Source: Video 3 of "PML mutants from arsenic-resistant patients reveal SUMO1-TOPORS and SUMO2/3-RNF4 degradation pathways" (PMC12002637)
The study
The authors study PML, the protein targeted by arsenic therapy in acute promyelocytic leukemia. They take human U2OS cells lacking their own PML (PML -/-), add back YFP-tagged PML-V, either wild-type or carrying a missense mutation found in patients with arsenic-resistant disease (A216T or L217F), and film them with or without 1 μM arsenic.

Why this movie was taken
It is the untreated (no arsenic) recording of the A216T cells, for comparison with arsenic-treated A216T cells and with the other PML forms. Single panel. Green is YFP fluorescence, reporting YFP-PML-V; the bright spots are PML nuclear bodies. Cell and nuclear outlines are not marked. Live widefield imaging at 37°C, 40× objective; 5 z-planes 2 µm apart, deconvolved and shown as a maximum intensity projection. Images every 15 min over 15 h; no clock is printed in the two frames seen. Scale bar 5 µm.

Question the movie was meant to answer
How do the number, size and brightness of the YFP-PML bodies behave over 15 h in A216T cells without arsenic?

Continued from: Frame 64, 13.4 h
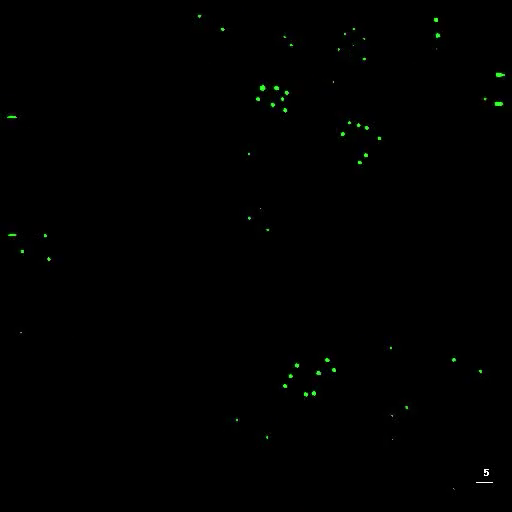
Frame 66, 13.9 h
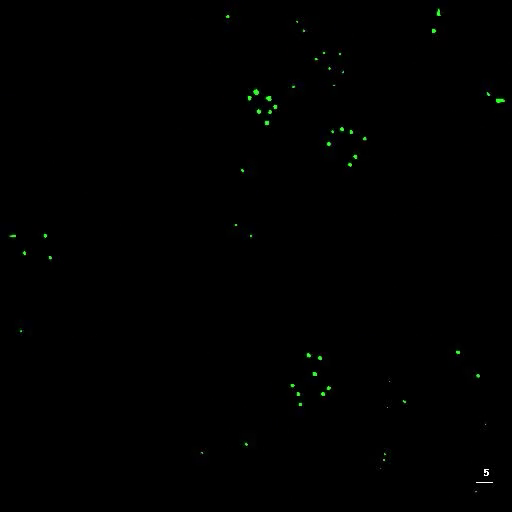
The established A216T PML-V bodies still persist, and neighbouring nuclei now turn in opposite senses. The eight-body nucleus rotates another 40-50° anticlockwise, and its stretched row of three shortens from about 7 back to 6 µm, supporting reversible flattening or tilt. The large-body nucleus turns about 25° clockwise, almost all by 13.6 h, while its seven-body neighbour turns about 15° anticlockwise. Both move about 4 µm the same way with complete sets.

The pair beside the eight-body nucleus widens from 10 to 13 µm while turning about 40°, so my doubt about one nucleus eases; tilt could explain the temporary shortening.

The dim top group migrates about 9 µm with all six specks at 13.6 h and five at 13.9 h, while the nearby close pair moves oppositely, strengthening the case for two nuclei.

At the left edge, one body is lost at 13.6 h and returns as its nucleus moves back inward, fitting exit rather than dissolution. The former five-body set has not reappeared, and a small close pair of specks at lower right, present from 13.6 h, could be refocusing or assembly.

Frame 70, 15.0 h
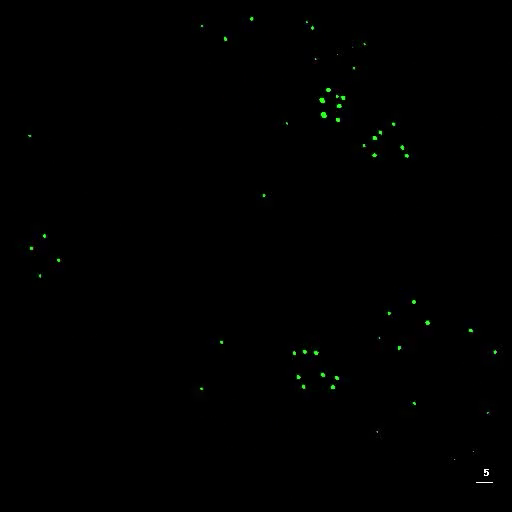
The A216T PML-V bodies persist to the last new view at 14.7 h. About 58 foci are seen, against about 50 at the start, though nuclei entering and leaving limit that comparison.

The main nuclei move only a little. The eight-body nucleus turns about 10° anticlockwise with all eight bodies, and its seven-body neighbour turns a similar amount the same way. The large-body nucleus turns about 13° clockwise and moves about 3 µm; two of its seven bodies now touch, through contact or projection overlap. The dim top group migrates a few micrometres closer to it, so neighbouring nuclei now nearly overlap in view.

At lower right, the small close group of specks is now four strong, and a second compact cluster of three specks appears about 30 µm from it, near where the five-body set was last seen. Two daughter nuclei rebuilding their bodies could look like this, but so could one cell refocusing beside an unrelated one, and I cannot link either cluster to a vanished group.

The final frame, labelled 15.0 h, repeats the 11.7 h view down to its faintest specks, so it adds no later event. Persistence shows stable body populations under these conditions, not slow PML turnover.

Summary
In these PML -/- cells, A216T YFP-PML-V assembles into compact bodies, mostly about 1 µm across and up to about 2 µm. Established bodies keep their relative positions as nuclei migrate and rock, probably because chromatin confines them.

At 0 h, roughly 50 foci are present. The bottom nucleus holds seven bodies, gains an eighth by 7.1 h and keeps all eight. The large-body nucleus goes from four bodies to six by 3.0 h and seven by 11.2 h. The top nucleus enters view with seven and keeps them. Losses are confined to particular cells: the lower-right group (5.5 h), the small central group (7.6 h) and the five-body nucleus (five to one, 12.5-13.4 h).

The frame labelled 15.0 h repeats 11.7 h, so the usable record ends at 14.7 h. Other frames repeat too: 43 distinct time points remain, about 10.5 h at 15-minute intervals, so label hours overstate elapsed time. Eleven earlier time points precede 0 h.

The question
Partly answered. Without arsenic, A216T bodies show no general loss, shrinkage or dimming. Foci vary between about 40 and 60 (53 at 0 h, 39 at 7.1 h, 58 at 14.7 h) as cells cross the borders and specks pass the detection threshold. Individual nuclei are better evidence: the bottom and large-body nuclei gain bodies and about 20-40% in displayed signal, while the top nucleus keeps seven bodies but loses about a quarter. Total displayed signal ends where it began. The same measure falls to about a third in the arsenic-treated A216T movie and about 60% in the untreated wild-type one, so it can detect loss, but different cells in one field each do not support a comparison of mutants. Projection, deconvolution and display saturation limit brightness, and turnover cannot be seen.

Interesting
1. *Possible division.* The central group becomes one brighter body, is lost (6.8-7.6 h), and two small bodies appear nearby by 9.0 h and separate to 22 µm by 10.6 h. The five-body set also tightens and disappears, and two speck clusters about 30 µm apart lie nearby at 14.7 h. In wild-type and arsenic-treated A216T movies, bodies gather into a few large clumps before new sets appear, and mitotic aggregation is known (PMC6721746). Low confidence, since lineage was not followed. Test with H2B-mCherry and tracking.

2. *Bodies added within a nucleus.* The eighth body's signal rises nearly threefold from 7.1 to 9.3 h and then levels off while its neighbours hold, and two small bodies in the large-body nucleus also grow. This favours addition of PML-V over tilt. S-phase fission is another source of bodies reported elsewhere, but no split is seen. Moderate confidence in growth, low in mechanism. Test with finer z-stacks, a PCNA marker and photoconvertible PML.

3. *Contact without fusion.* In the top nucleus, bodies approach to about 1 µm (5.5 h) and 1.5 µm (12.0 h), then separate. Slow PML-V exchange (PMC2854101), shells or chromatin may resist merging. Moderate confidence that they do not fuse, low that they touch. Test with fast 3D imaging and FRAP, comparing wild-type PML-V.

